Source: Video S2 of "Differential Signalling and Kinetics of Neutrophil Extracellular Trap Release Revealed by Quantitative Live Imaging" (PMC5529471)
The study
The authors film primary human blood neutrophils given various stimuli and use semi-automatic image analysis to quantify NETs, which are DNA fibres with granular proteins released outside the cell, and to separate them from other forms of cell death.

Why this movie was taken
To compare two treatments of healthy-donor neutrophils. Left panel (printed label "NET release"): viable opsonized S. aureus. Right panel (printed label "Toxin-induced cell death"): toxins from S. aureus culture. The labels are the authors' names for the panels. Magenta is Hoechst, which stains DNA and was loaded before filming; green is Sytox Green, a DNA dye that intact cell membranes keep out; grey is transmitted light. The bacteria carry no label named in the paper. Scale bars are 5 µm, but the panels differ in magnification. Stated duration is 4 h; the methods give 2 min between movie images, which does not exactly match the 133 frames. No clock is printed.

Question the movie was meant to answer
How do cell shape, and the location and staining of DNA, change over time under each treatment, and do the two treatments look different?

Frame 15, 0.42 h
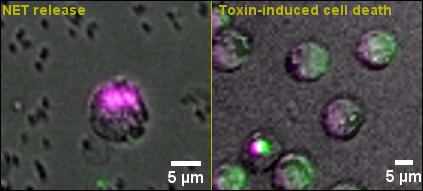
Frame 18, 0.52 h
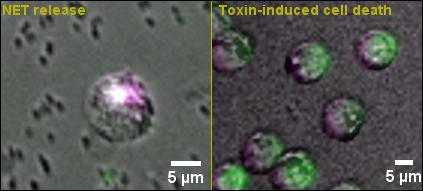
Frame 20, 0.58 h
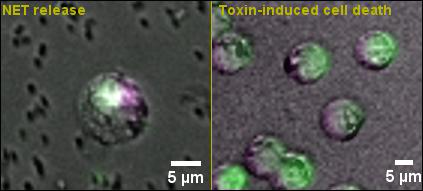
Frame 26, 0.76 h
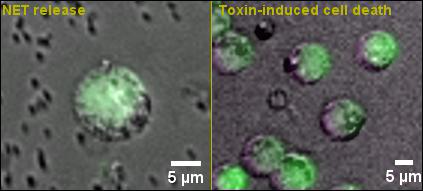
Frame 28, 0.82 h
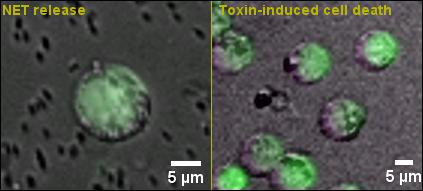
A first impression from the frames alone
An internal axis present before release seems to predict where DNA escapes first and last. Seen: the nuclear part that converts to Sytox late lies toward the side where granules and inclusions later remain. The outline is lost first on the opposite side just after 1.61 h, while the granule side holds until it seeps from about 3.1 h and opens at about 3.7 h. Inference: the polarity of the cell at rounding (nucleus, granules, residual cortex) may set the direction of NET release roughly an hour before rupture, perhaps because granule-rich cytoplasm keeps a stronger cortex or buffers gel pressure. This is one cell, so the agreement may be chance.

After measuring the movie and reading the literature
One cell's DNA escaped opposite its granules
In the one neutrophil that could be examined, the outline gave way first on the side opposite a cap of granules and dark bodies present for about 50 minutes, but the nucleus at rounding pointed elsewhere, no second cell could be tested, and a published study had already shown that the break point can be predicted.

The decisive test, cap angle against rupture angle in many cells, could not be run: only one NET-forming cell in the paper's four movies was filmed with transmitted light. Everything below is 1 of 1.

A neutrophil making a NET must tear its membrane somewhere. The first reader proposed that this cell carried an axis, visible well before release, that foretold where DNA escaped first and last. The later geometry is there; the earlier part is not.

By 0.82 h swelling chromatin fills most of the cell, and granules and dark bodies, about the size of the free bacteria, form a cap on the right. It stays at 20-31 degrees by one measure and 353-1 by another until 1.58 h, with the smooth DNA mass opposite, at 194-200 degrees. That last angle depends on the chosen cell centre: a rejected automatic fit gave 97-118. Between 1.61 and 1.64 h green nearly doubles and shifts left, reaching furthest at 180-210 degrees, though release is only weakly directional. In the red channel the outline fades first on the left and lower left. The far side keeps a sharper edge for over an hour, but that sector is centred at the upper right, some 30-40 degrees from the cap, and DNA later spreads that way.

Against the claim, the nucleus at rounding sat at the top, about 90 degrees from the break, as did the first Sytox-bright blob. The dark bodies had no stable position before 0.82 h. The late-staining lobe depends on comparing Hoechst with Sytox, and elsewhere in this movie and in Video S1 Sytox lies about 3 µm to one side of Hoechst in cell after cell. Here the sense is opposite and the shift changes with time, so some real staging may remain.

A mechanical cause, chromatin abutting the membrane on the left while the cap shields the right, is inference. Chance, a bacterium at the lower-left rim, and earlier cell shape remain open.

The source paper describes spreading and membrane break without direction; Fig 1B shows leftover membrane patches. Figs 3 and 4 were not opened. Neubert and colleagues already report that rupture location is predictable from nuclear position and the former long axis. What is left as new is one descriptive S. aureus case in which a granule and inclusion cap marks the side holding longest. It earns modest interest until counted in many cells with registered channels and a membrane marker.

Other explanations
1. Chance alignment. For: 1 of 1 cell, broad sectors; agreement within about 30 deg has a chance near 1 in 6. Against: nothing decisive. Likelihood about 30%.

2. Local weak point: a bacterium touches the lower-left rim and debris sits at the upper left, where the outline was already faint (43-48 at 120 deg, frames 45-53). For: first loss lies between them. Against: both were present for many frames without leakage. About 15%.

3. Prior cell shape: the published rule places rupture near the former long axis on the side that retracted last. For: independent population data. Against: not measured here. About 10%; can act together with the main account.

4. Hoechst-Sytox displacement makes the early and late lobes (attacks that element only). For: right panel of S2, green 12-19 px right of magenta in several cells, about 3.6 µm; S1 inset 2.8 µm, R 0.94, 27 pairs. In the left panel a shifted two-copy model raises fit at frame 20 from 0.37 to 0.64. Against: opposite sense here; fitted shift not constant (-6, -12, -14 px, the last at the search limit); centroid gap grows 1.8 to 7.8 px over frames 16-23. About 50% for the lobes. It cannot explain outline loss in the red channel.

5. Polarity of the nucleus at rounding sets direction. Against: about 90 deg off. Under 10%.

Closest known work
Nearest, opened: PMC6138659 (Neubert 2018), 'Location of membrane rupture' and Fig 6 legend. Same: human neutrophils, rupture site predictable from nuclear position relative to the membrane and from the former long axis (n = 17). Different: mainly PMA; no granule or bacterial cap and no late second opening in the section read. Left as new: only a description of one S. aureus cell in which a cap marks the side that holds longest.

PMC5529471, the source, opened: same cell, no direction analysis.

PMC7132277 (Thiam 2020) could not be opened, so not excluded. PMC4471680, PMC10418979, PMC5423591 and PMC5343011: abstract openings only, nothing on rupture direction there.

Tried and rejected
- Automatic circle fits failed in several frames (18, 19, 28 visibly wrong). Its angles are not used, though they ran against the reading: Sytox mass at 97-118 deg in frames 36-52, against 194-200 deg with hand-read centres. The DNA-mass direction therefore depends on the chosen centre.
- Unsigned colour correlations gave zero shift even in S1 where displacement is visible; not used as negatives. Signed-difference pairing recovered it.
- Right-panel shifts of 25 px in later frames hit the search limit; discarded.
- Bacterial clump against NET direction in the heat-killed panel of S3: 9 events, contaminated by neighbouring nuclei and bacteria; NET centroids relative to their own detection window gave no usable direction. Neither support nor refutation.
- Green saturation after release (up to about 1,900 px) limits intensity claims, so outline contrast was taken in red.

